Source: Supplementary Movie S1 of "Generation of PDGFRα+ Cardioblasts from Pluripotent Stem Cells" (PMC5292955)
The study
The authors take mouse and human pluripotent stem cells, guide them to mesoderm, and test how small molecules affect their commitment to the heart lineage. In the mouse protocol, Flk1+ mesodermal precursors are sorted at day 4.5 after withdrawal of LIF and plated on OP9 feeder cells whose division is blocked with mitomycin C.

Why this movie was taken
It is a live view of a treated culture at day 10.5, the day the differentiation is assessed. The cells received CsAYTE: cyclosporin A, the ROCK inhibitor Y27632, the antioxidant Trolox and the ALK5 inhibitor EW7197. They are probably from the mouse embryonic stem cell line EMG7 (GFP under the αMHC promoter), but the legend does not name the line. Single panel, transmitted light with a phase-contrast look; no fluorescence is shown, so the greenish tint is not a marker. Frame interval, playback speed and scale are not given; many of the 237 frames are repeats (about 77 distinct).

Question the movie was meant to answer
What do the cells in the treated co-culture look like and do at day 10.5, and does this differ across the field?

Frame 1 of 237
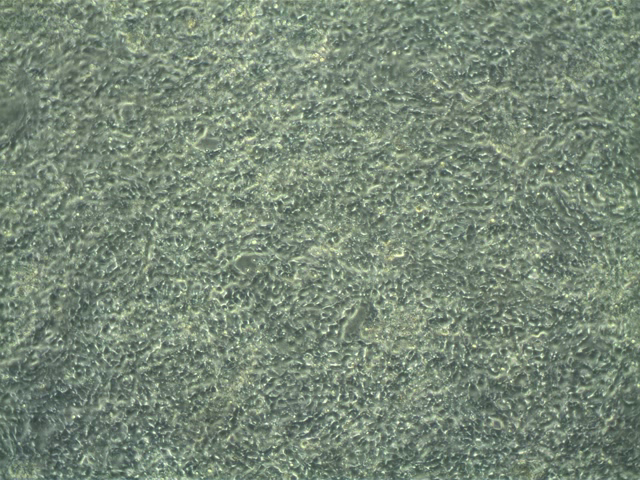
The culture is a dense, continuous sheet six days after Flk1+ mesodermal precursors were plated on OP9 stroma. Flk1+ mesoderm can give rise to cardiac, endothelial, smooth muscle and blood cells; growth-arrested OP9 cells supply adhesion and secreted signals without overgrowing it. In other work, cyclosporin A strongly increases cardiac yield from these precursors. Y27632 lowers ROCK-driven actomyosin tension and aids survival, Trolox limits oxidative damage, and EW7197 blocks TGF-β signalling through ALK5, which otherwise can favour smooth muscle and fibroblast-like fates.

If the cells have become cardiomyocytes, some should depolarise spontaneously, admit calcium and shorten their sarcomeres, while gap junctions pass the excitation to neighbours. The movie can therefore test function directly: whether cells beat, how widely, and whether together.

For now, small, refractile, tightly packed cells cover nearly the whole field, with no large bare areas, so survival and expansion have probably been good. They run in loosely aligned swirls in places, and a few smooth oval patches interrupt them, perhaps gaps showing flat stroma or large spread cells. Packing this tight would favour mechanical and electrical coupling, but a still phase image cannot separate cardiomyocytes from other mesodermal derivatives or show contraction.

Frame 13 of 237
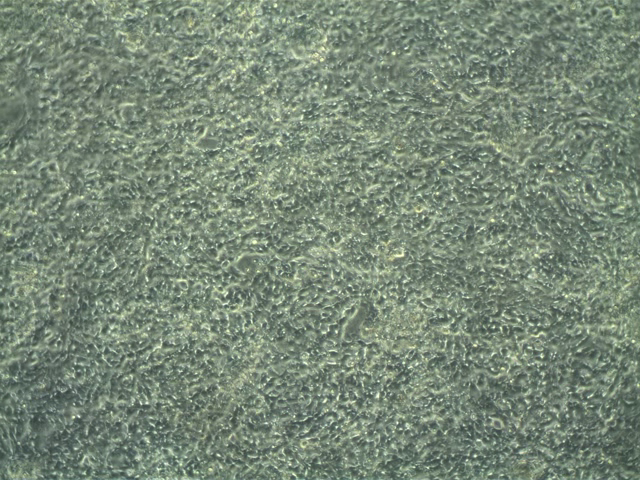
Cells across the sheet are probably beating, and not all at the same moment. The smooth oval patch in the centre flattens, reopens, flattens again and reopens by the current frame, while a refractile granule beside it shifts and returns. When the patch reopens, the tightly packed cells farther up are the ones drawn together, and by the current frame it is the cells around a small smooth patch there. The surrounding cells keep their neighbours, so this is recoverable strain rather than migration. The elongated patch nearby hardly moves, and sharpness stays steady, which argues against drift or refocusing.

Cardiomyocytes would produce this as calcium binds troponin, sarcomeres shorten, and calcium is pumped back. ROCK inhibition need not prevent it, since calcium acting through troponin, rather than ROCK, switches on sarcomeric contraction. The oval patch itself is perhaps passive, squeezed by contractile neighbours. Alternating contraction in separate regions suggests that excitation reaches them at different times, but two cycles give neither its path nor its rate.

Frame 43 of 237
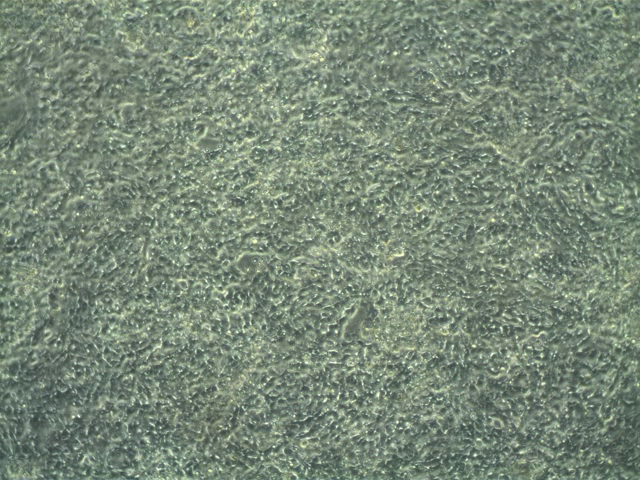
The sheet keeps contracting and recoiling as narrow bands of shortening, which strengthens the case for spontaneously beating cardiomyocytes. The cells just below the oval patch pull together and drag it downward early in the interval, then again a little later. The patch rebounds tall, is clearly squeezed, rebounds tall again and is nearly at rest by the current frame. Each rebound comes as the cells just above it draw together, so a tall patch is being stretched by contracting neighbours, not simply relaxing.

The packed cells between this patch and the small one farther up contract at yet other moments, and the small patch itself is squeezed in the current frame. Neighbouring regions therefore take turns. A shared passive pull would strain them together, so excitation relayed through gap junctions is the better explanation, although stretch through adhesions must add to it. The cells return to the same places, so their tension is cycling, not driving migration. Repeated frames and the unknown interval still prevent a beat rate.

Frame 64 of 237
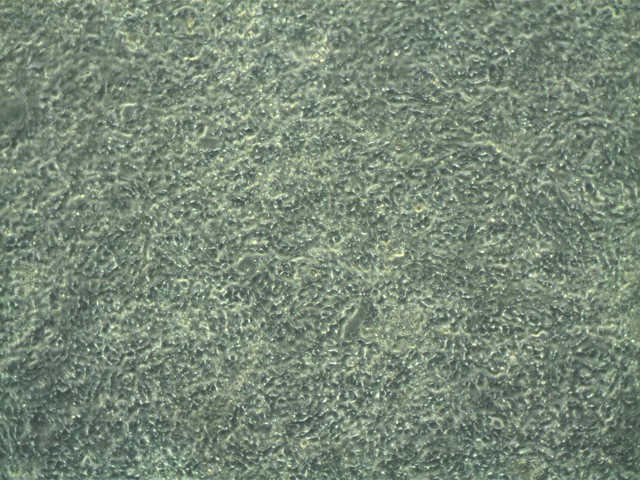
The central cells contract three times in this interval, and the pattern now shows a travelling wave of contraction. The oval patch is squeezed at the start, squeezed again and more strongly partway through over two consecutive samples, and squeezed once more in the current frame, opening in between. Before the middle squeeze, the cells just below the patch draw together first; the band of shortening then moves up through the patch. In the same samples another band ahead of it advances toward the upper edge of the sheet. The small patch farther up is compressed between two of the central squeezes, so it also beats, but later in the cycle.

This order is what conducted excitation would give: each row of cardiomyocytes depolarises, passes current to the next through gap junctions, and shortens in turn. The bands lie about two fifths of the field's height apart, so more than one is on the sheet at once.

The elongated patch again barely changes shape, and the cells round it stay quiet too, perhaps because they are not excitable or are firmly anchored.

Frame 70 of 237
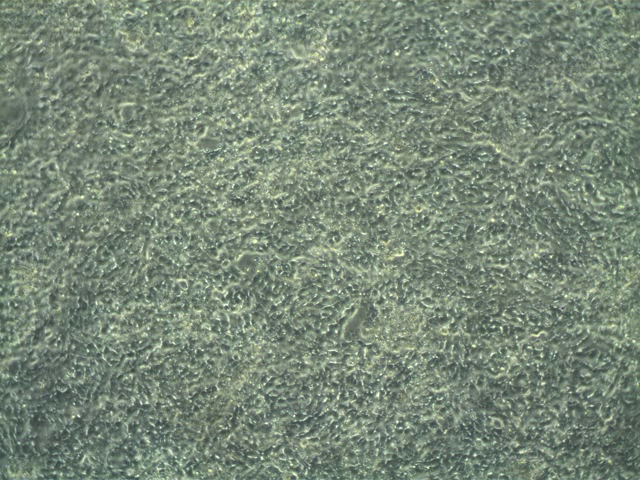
The contraction band leaves the central cells and moves up the sheet. The oval patch starts squeezed, then rebounds tall as the cells directly above it draw together, and settles near its resting shape by the current frame. The small ring-shaped cell beside it follows the same course, squeezed and then stretched. Meanwhile the small patch farther up goes from open to compressed, and the cells just below the oval patch begin to shorten again. One region is therefore recovering while the next is contracting and another beat is arriving from behind.

The cells keep their neighbours throughout, as expected when each group loads, shortens and is stretched back by the next. The early tall shape probably owes more to active pull from the cells above than to elastic recoil alone. Relaxation of the central cells would follow calcium return to the sarcoplasmic reticulum and export from the cell. The elongated patch still barely deforms, so the wave does not visibly recruit that area. The strain is not centred on the oval patch, which is simply one easily seen marker along the wave's path.

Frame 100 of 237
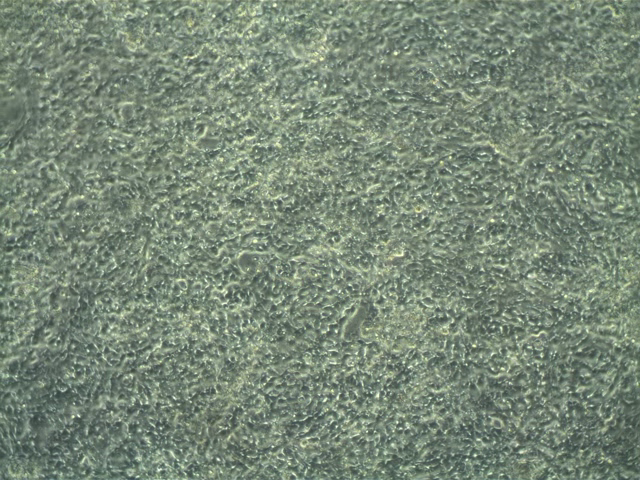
Two more contraction waves pass through the oval patch, and in the current frame the second has just left it. In each cycle the cells below the patch draw together first. The patch and the small ring-shaped cell beside it are squeezed next, and then the cells directly above contract while the patch springs tall. The current frame shows that last stage, so the central cells are being stretched rather than shortened. The small patch farther up is compressed at other times, nearest to the moments when the cells below the oval patch shorten, because it is being reached by the wave ahead.

The same order in both cycles points to excitation conducted along a fixed path through coupled cardiomyocytes. In other work, cardiomyocytes grown from Flk1+ mouse cells on OP9 with cyclosporin A beat spontaneously and carry connexin 43 at their borders (PMC3043062), so gap-junction relay is plausible here. Adhesions and stroma probably help restore the resting shape. The elongated patch again changes little while the wave passes beside it. Beating is therefore repeated and ordered in space, but not simultaneous across the field.

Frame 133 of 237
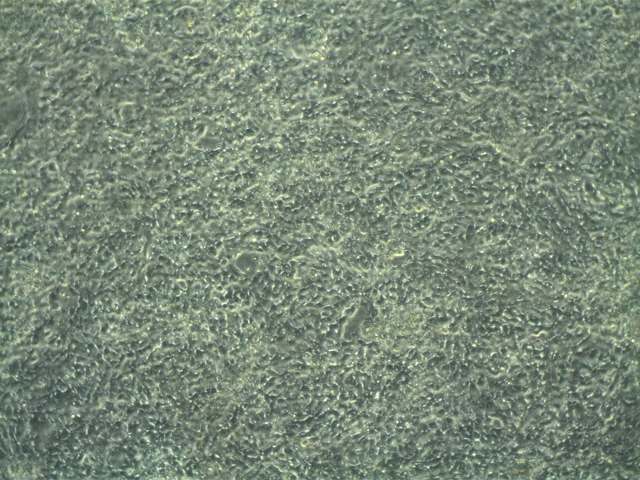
The central cells go through a full contraction and then a second one before ending stretched. The cells below the oval patch draw together, the patch is strongly squeezed and its small ring-shaped neighbour with it, and then both reopen. Over the next few samples the contraction band creeps upward through the packed cells, reaches the small patch farther up and compresses it, then moves on toward the upper edge. The small steps make its direction plain: it comes from below the oval patch and travels away from it.

Meanwhile the oval patch rests, until a second strong shortening gathers just below it. By the current frame that band has passed, the cells directly above are contracted, and the patch is pulled tall with its rim nearly complete. That rounded shape is therefore active stretch by neighbours more than full relaxation.

An electrically relayed beat explains a band that keeps its strength as it crosses the sheet; a purely passive pull should fade with distance. The elongated patch changes little, so the wave still spares that area.

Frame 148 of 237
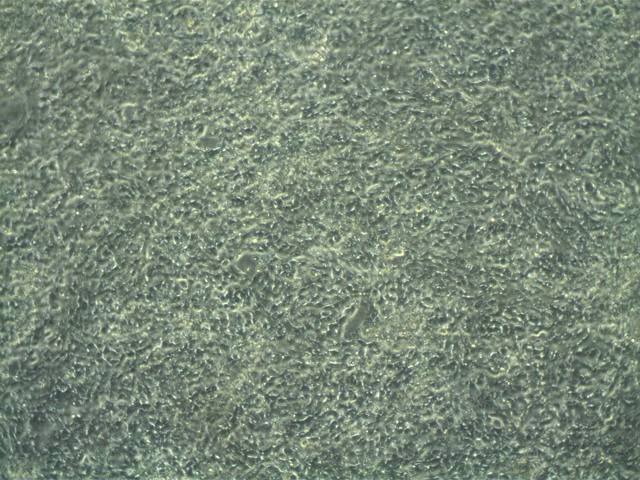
One contraction wave passes the centre and the central cells then rest, with the next wave gathering below them. The cells just below the oval patch shorten first. The band then reaches the upper border of the patch, which is drawn out as the cells above contract, and the patch returns to an open, steady shape that it keeps to the current frame. While it rests, the band moves on through the packed cells and strongly compresses the small patch farther up, then passes beyond it.

In the current frame the oval patch is still at rest. The shortening that has begun lies in the cells below it and on the far side of the elongated patch. The wave thus seems to arrive on both sides of the quiet area at once. Resting between beats would fit cells that have cleared calcium and recovered excitability before the next excitation arrives. The strain is shared over a wide area by conduction, since steady sharpness gives no sign of beat-linked refocusing. The elongated patch again barely deforms.

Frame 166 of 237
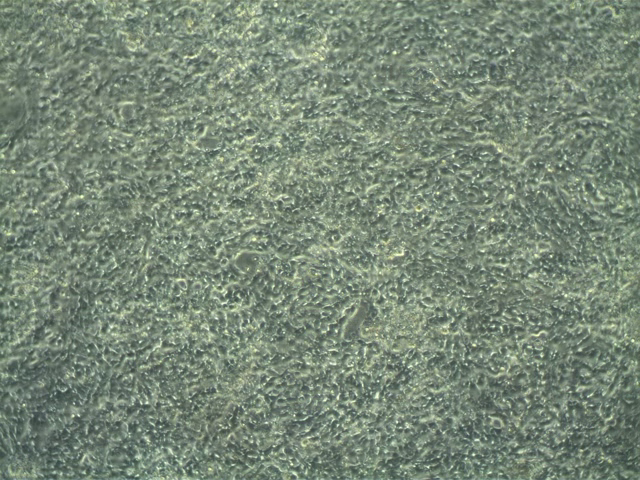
A contraction wave crosses the oval patch, and a second has just passed it by the current frame. The cells below draw together over the first samples, then the patch and its small ring-shaped neighbour are squeezed, and as the cells above shorten the patch opens. The same cells below contract again, and in the current frame the patch stands tallest while the cells directly above it are contracted. It is therefore stretched by its neighbours, not simply relaxed.

The packed cells between this patch and the small patch farther up contract in their own turn, between the two waves. The cells below the oval patch move about twice as far as the patch, so the patch is just the easiest place to see a contraction that belongs to a wide, coupled group of cardiomyocytes. Y27632 may also leave the non-muscle cells softer and easier to stretch, though this movie cannot test that. The elongated patch again barely deforms: the band runs up both sides of it and closes again above, as a wave would around cells that do not contract.

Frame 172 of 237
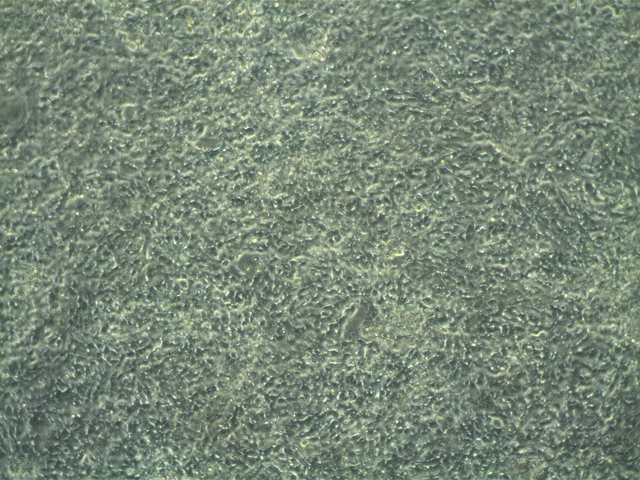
The next beat is arriving, but in the current frame it has reached only the cells just below the oval patch. Those cells draw together strongly and their refractile rims shift, while the patch itself settles from its stretched, tall state to an open resting shape. The apparent loss of height is thus the end of a stretch and not yet a squeeze.

The band that passed earlier has meanwhile moved up through the packed cells and past the small patch, and in the current frame lies between that patch and the upper edge. Two successive waves are therefore on the sheet together, one entering the centre and one leaving above. A field that contracted at one instant could not show this; excitation conducted from group to group can. In other work, strands of mouse embryonic stem cell-derived cardiomyocytes conduct several times more slowly than primary ventricular cells (PMC4585316), and slow conduction would bring successive waves close together. With no scale or interval, the speed here stays unknown. The elongated patch changes little.

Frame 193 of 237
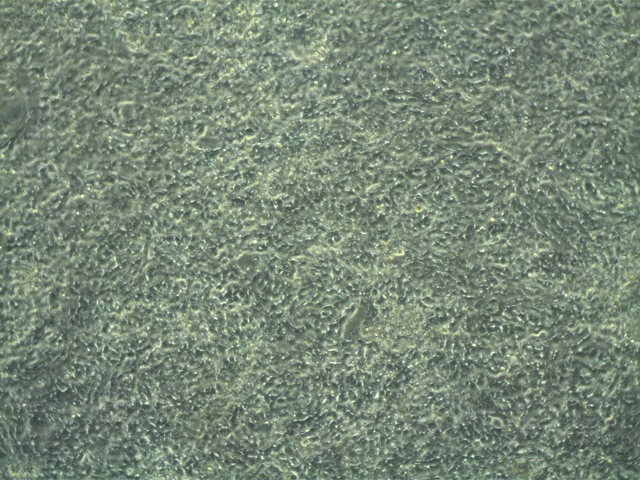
The central cells contract twice, with a full recoil between, and are being released by the current frame. The oval patch is squeezed over the first two samples, its small ring-shaped neighbour with it, as the band passes slowly through. The cells above then shorten, the patch stands open and rests, and the small patch farther up is compressed in its turn. Next the cells below the oval patch and the patch itself shorten again. In the current frame the band lies at the upper border of the patch, which still looks drawn out obliquely, while the cells below are already stretched.

The recoil between the two beats looks complete, so calcium was probably cleared in time. Successive bands keep similar spacing even though they advance by very different amounts from one sample to the next. The samples are therefore probably unevenly spaced in time, and pauses in the beating cannot be read from them. The elongated patch holds its shape and neighbours keep their places. The far swirls soften slightly without shifting in step, so little contraction can be claimed there.

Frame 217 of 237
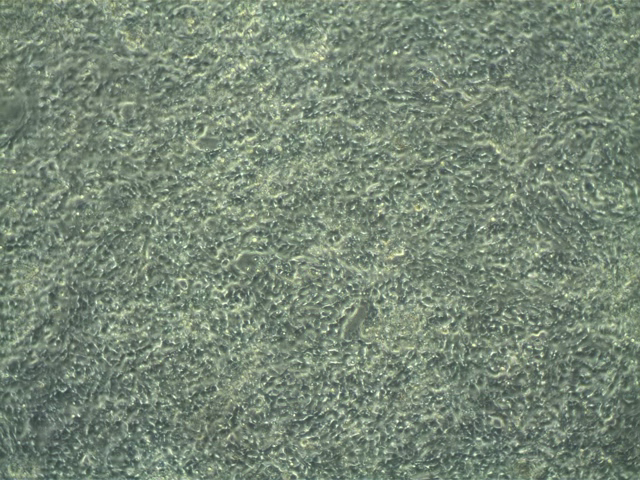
The central cells contract twice more, and the second contraction is over by the current frame. After a rest, the oval patch flattens and the small ring-shaped cell beside it is pinched. The cells directly above then shorten and the patch springs tall, and it stays open for several samples. A second squeeze follows and is released the same way, so the patch is open and its ring-shaped neighbour distinct in the current frame.

The rest of the sheet follows in order. After each central squeeze the packed cells between the two patches contract, and the small patch farther up is compressed in the pause between the two squeezes. In the current frame the band is in those packed cells, below the small patch. Brief shortening that passes up the sheet, with a longer rest at each place, suits excitation relayed through cardiomyocytes that clear calcium before the next beat. Neighbours keep their places, so the strain remains elastic. The elongated patch barely deforms, and the bands pass it on either side, which leaves the response uneven across the field.

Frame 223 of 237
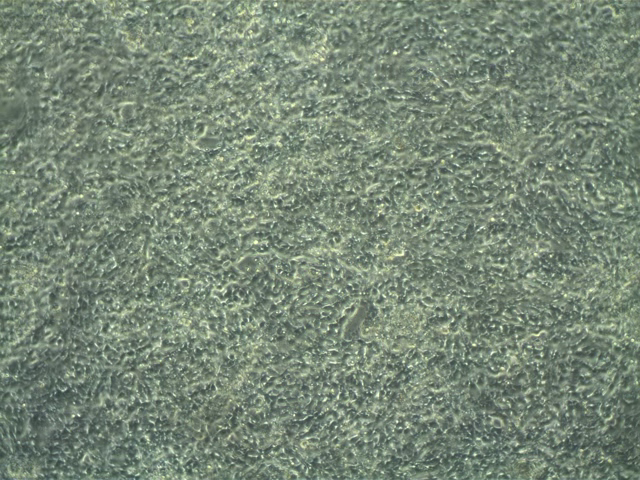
The next contraction wave enters the centre, and its order is clear. The cells just below the oval patch shorten first, including the bright-rimmed cell there, while the patch is still open with a clear rim. One sample later those cells have recovered, and the patch has flattened, with its upper border drawn out and the small ring-shaped cell beside it pinched into a slanted outline. The nearby granule shifts in the same step and the elongated patch stays in place. Such local, sequential displacement cannot come from refocusing or drift. It fits calcium-triggered shortening that is fast relative to the sampling and is handed from one group of cells to the next.

The small patch farther up is not squeezed in this step. The wave ahead has already passed it and in the current frame compresses cells near the upper edge. Pull through adhesions probably adds to the strain, since the patch is drawn toward the contracting cells below, but a passive pull alone would not give this fixed order.

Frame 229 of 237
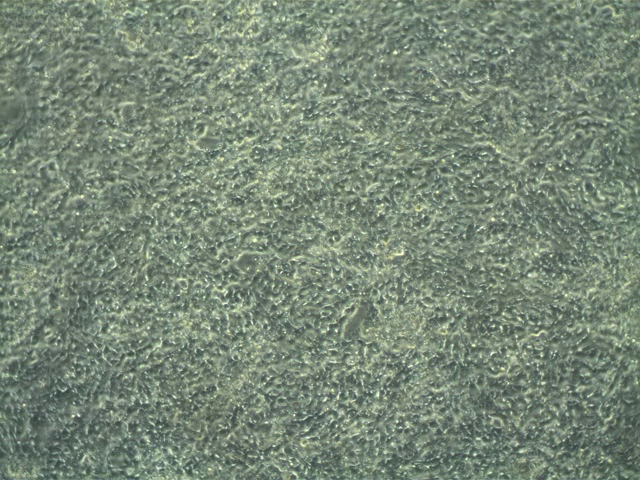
The wave leaves the central cells and compresses the small patch farther up. The oval patch, flattened at first, springs tall within one sampled step as the cells directly above it draw together, and the nearby granule moves back. By the current frame the patch has lost some of that roundness and the small ring beside it is distinct. This is probably settling from stretch to rest, since the cells above have let go and those below have not yet begun to shorten.

The small patch is open when the oval patch is stretched and is compressed in the current frame, when the oval patch is nearly at rest. The two therefore differ in phase, not just in stiffness. Conducted excitation that reaches the oval patch first and the small patch later in the cycle explains this directly. As cross-bridges detach behind the band, the stretched sheet recoils and the cells keep their neighbours. The elongated patch again barely deforms, although the contraction band forms a continuous arc above it as the oval patch springs tall.

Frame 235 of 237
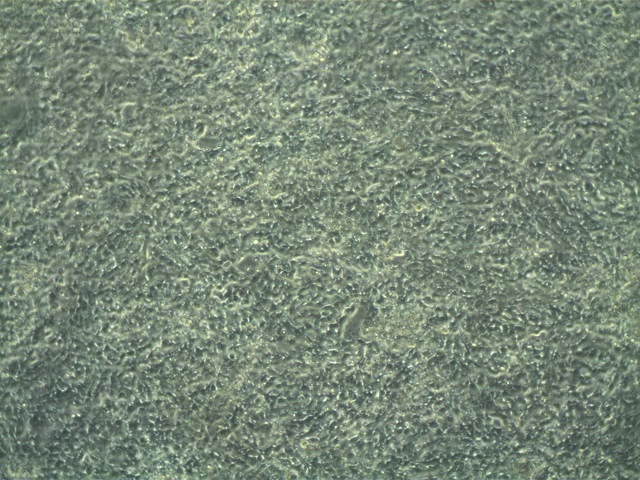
Another wave enters the centre, repeating the last one step for step. The oval patch is still open with its arched rim while the cells just below it, including the bright-rimmed one, draw together. In the next sampled step those cells recover and the patch flattens, as the small ring-shaped cell beside it is squeezed from round to narrow and slanted. The last three central squeezes come at equal spacing, four distinct samples apart, so the beating may be regular.

The small patch farther up is open in the current frame because the previous band has moved past it to the upper sheet. The elongated patch hardly changes, perhaps because its cells do not contract or are better anchored. The cells keep their neighbours, so contraction is still reversible strain.

The movie therefore supports repeated beating over a wide connected sheet, carried as bands that travel up past the oval patch, then the small patch, toward the upper edge. It does not give the rate in real time, the origin of the wave or which individual cells are cardiac.

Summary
The culture is a dense sheet of mesoderm-derived cells on growth-arrested OP9 stroma, and most of it is crossed by repeated waves of contraction, very probably from spontaneously beating, coupled cardiomyocytes. In such cells, depolarisation admits calcium, calcium releases more from internal stores and binds troponin, sarcomeres shorten, and calcium removal lets the sheet recoil. Gap junctions relay the excitation, while adhesions also pull passive neighbours.

From frame 1 the cells cover almost the whole field, with loose swirls and a few smooth patches. Narrow bands, in which the cells lose roughly a tenth of their area, move up the sheet: first the cells below the central oval patch, then the patch, the packed cells above it, the small patch farther up and the upper edge. The direction is plainest where the band advances in small steps (frames 52 to 58, 115 to 127 and 142 to 154). The order is clear again at frames 220 to 235. Bands lie about two fifths of the field's height apart, so more than one is often present at once. When the oval patch looks tallest it is being stretched by contracting cells above it. The cells keep their neighbours, so this is reversible strain, not migration. The movie gives no frame interval or scale, so neither beat rate nor conduction speed follows.

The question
The movie answers this in large part. At day 10.5 the treated cells form a tightly packed, nearly continuous sheet, and about three quarters of the field deforms and recoils in each cycle. Beating is coordinated but not simultaneous: regions contract in a repeated order, as conducted excitation would produce. The response does differ across the field. The cells below the oval patch move most, and the oval patch and the small patch farther up deform to a similar degree at different times. The area around the elongated patch moves about a quarter as much as the oval patch, and the far swirls hardly contract. Focus stays steady, so refocusing does not explain this. Without a marker, the cardiac fraction is unknown, since some moving cells may be passive; without an untreated culture, the effect of CsAYTE is untested.

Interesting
The contraction bands run up both sides of the quiet area around the elongated patch and join again above it. That area may be an island of non-cardiac or uncoupled cells, or better anchored. In other cardiac monolayers, dense non-conducting cells can block waves, which then go around the block and may re-enter (PMC6438583). I am confident of the difference, not its cause. Staining for cardiac troponin T, connexin 43, vinculin and stromal markers after displacement mapping would test it.

Successive bands are close together, which implies slow conduction, fast beating or both. Immature cells, few gap junctions or interspersed non-muscle cells could slow conduction; mouse embryonic stem cell-derived strands conduct several times more slowly than primary ventricular cells (PMC4585316). A wave this regular could come from a pacemaker site outside the field or from a circulating wave. Confidence in the wave is high and in its source low. Wide-field voltage or calcium imaging at high speed, with a scale and a gap-junction blocker, would decide.

The apparent pauses in the beating are not good evidence of irregular pacing. Band spacing stays nearly constant while the advance per sample varies widely, so capture was probably uneven; over the last three central squeezes (frames 211 to 235) the spacing is even. Confidence is moderate. Continuous video with time stamps in the αMHC-GFP line, with a spectrally distinct calcium indicator, would settle the rhythm and separate active cells from passively pulled ones.

